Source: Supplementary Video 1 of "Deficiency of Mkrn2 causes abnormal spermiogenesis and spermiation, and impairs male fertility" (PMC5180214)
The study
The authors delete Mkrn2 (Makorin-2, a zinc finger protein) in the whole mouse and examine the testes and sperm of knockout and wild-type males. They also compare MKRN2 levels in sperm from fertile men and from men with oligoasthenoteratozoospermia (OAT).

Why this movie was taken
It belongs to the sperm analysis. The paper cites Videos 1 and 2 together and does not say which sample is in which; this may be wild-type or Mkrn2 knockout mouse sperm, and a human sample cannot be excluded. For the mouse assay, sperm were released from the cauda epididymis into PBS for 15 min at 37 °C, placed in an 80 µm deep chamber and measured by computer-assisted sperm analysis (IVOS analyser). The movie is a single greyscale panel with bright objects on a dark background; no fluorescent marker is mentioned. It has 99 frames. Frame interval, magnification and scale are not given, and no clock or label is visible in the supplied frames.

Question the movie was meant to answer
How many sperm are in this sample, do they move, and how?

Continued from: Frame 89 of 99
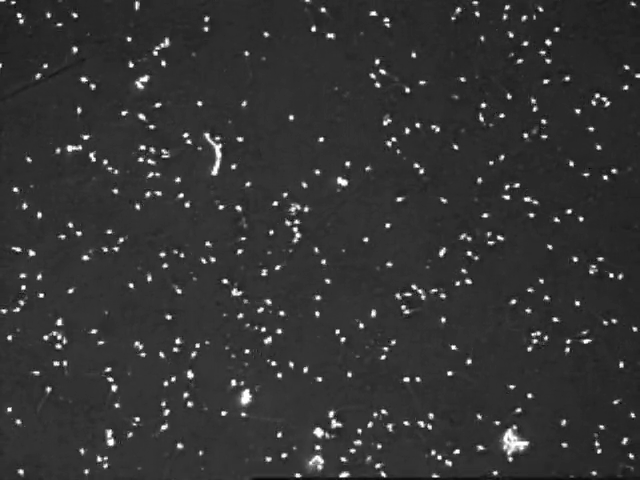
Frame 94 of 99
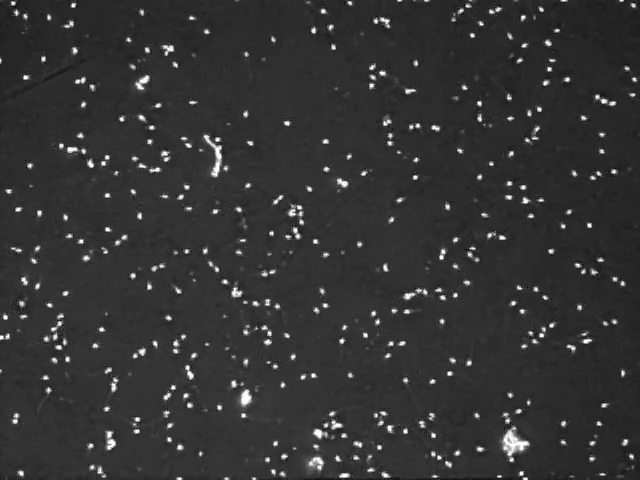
The swimming sperm still drive themselves along separate courses, and the ring-like group right of centre has flattened into a broken row, confirming that it was a transient crossing. The arc of heads along the left edge likewise disperses, and the group left of the curved rod is reshuffled within these few frames.

Beside the short-tailed head, the left-hand neighbour swings from side to side while advancing a head length or more, so its alternating bends still add up to ordinary thrust. The slow cell above also steps sideways and gains about one head length in this interval. Its earlier creep was therefore uneven progress, not failure of the axoneme. Their nearly fixed, short-tailed neighbour argues against drift.

Another head swims steadily toward the rod's convex side near its lower end at a normal pace; whether it crosses, as two others did, is not yet seen.

The tailed pair and large aggregate hold their places, and so does the piece joined to the elongated bright body. Fast, slow and inactive flagella thus coexist almost to the movie's end, without obvious slowing and without revealing genotype.

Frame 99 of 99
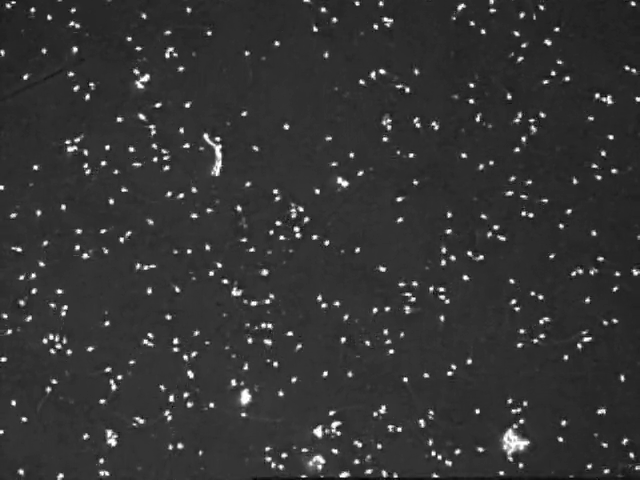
The active sperm keep swimming to the last frame, their axonemes evidently still supplied with ATP. The broken row right of centre opens into two loose groups, while in the lower left a column of heads gathers into a compact cluster. Earlier gatherings reopened, so crossing is likelier than agglutination, but the movie ends before showing it.

Close to the nearly fixed short-tailed head, two sperm advance only about half a head length each, rocking or creeping below the usual pace, so propulsion varies between cells and from moment to moment. The head approaching the rod's lower end merges with it; two earlier heads came out on the far side, but this one has not reappeared. The swimmer that seems to have joined the elongated bright body is still there and motionless.

The tailed pair and the large aggregate hold their places. Overall, this sample contains many sperm, with fast, slow and inactive cells together, no obvious fatigue and no clear hyperactivation. It shows neither scarce sperm nor general immotility. That would suit a functional wild-type sample, but without a label or scale it cannot establish genotype or species, or a role for Mkrn2.

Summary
Sperm swim because axonemal dyneins, fuelled by ATP, slide microtubule doublets and bend the flagellum; drag on those bends pushes the head forward. At frame 1, about 400 heads fill the field. By frame 8 many have left their places in different directions while immobile cells hold theirs, which excludes simple drift. The swimmers zigzag throughout: heads swing sideways by about two-thirds of a head length, reversing about every second frame, probably rocked by alternating tail bends, and gain roughly one head length every five frames. This pace shows little change from frame 1 to 99, so ATP supply probably stays adequate over this unknown duration. Swimmers repeatedly converge and part (frames 33-38, 58-67, 67-71), and two pass right across the curved rod (frames 34-45, 58-84), indicating crossing at different depths or brief contact. One stationary body is an exception: it enlarges when a swimmer meets it (frames 56-67) and stays enlarged. The long-tailed cell, a tailed pair at upper centre and a straight-tailed cell right of centre remain in place from frame 1 to 99. Active, slow and inactive flagella therefore coexist, without clear hyperactivation or recovery of the still cells followed.

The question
The movie largely answers this for one sample. It contains about 400 visible heads per field, steady from first frame to last; concentration needs the scale and dilution. At any time roughly two-thirds of the heads are changing place and three in ten stay put, a count blurred by crossings and by the slowest cells. Most movers progress independently along zigzag paths; their speed in real units needs the frame interval and scale. The paper's companion movie, Video 2, looks the opposite: about 60 heads, some 85% of them holding still and about one in nine moving, though its few swimmers go about as fast. If the pair are wild type and knockout, this dense, motile sample would suit wild type, and the difference would lie in sperm number and the fraction that moves more than in the speed of those that swim. Neither movie is labelled, so genotype, species and a role for Mkrn2 are not established by them.

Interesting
1. Several tailed cells keep position and tail shape throughout. Their flagella may be dead, ATP-starved or structurally defective. Stillness is well supported; the cause is unknown. Viability staining, demembranation followed by ATP and cAMP reactivation, and electron microscopy of axonemes would separate these.

2. Swimmers' net speeds spread widely around similar zigzags, the fast ones covering ground about two and a half times as quickly as the slow ones, and a cell above the short-tailed head averages about 60% of the usual pace (frames 84-99). Motility may be graded, through low-amplitude or uneven beating, though swimming in depth could look similar. Confidence is moderate. High-speed flagellar imaging in shallow and deep chambers, in both genotypes, would test this.

3. Most encounters reopen and the rod holds no swimmer for long: one crosses at full pace, another stays near it for several frames before leaving, and a third is still merged at frame 99. Yet the elongated bright body above and left of the rod gains a lobe as a swimmer meets it (frames 56-70), which swings, then lies still from about frame 84. Adhesion may be rare but lasting once a swimmer touches a cell already stuck. Confidence is high for low adhesion overall, moderate for this capture, because unfolding of overlapped cells could contribute. Three-dimensional tracking with a surface-blocking agent such as albumin, and viability dye on the stationary cells, would distinguish capture, depth overlap and unfolding.

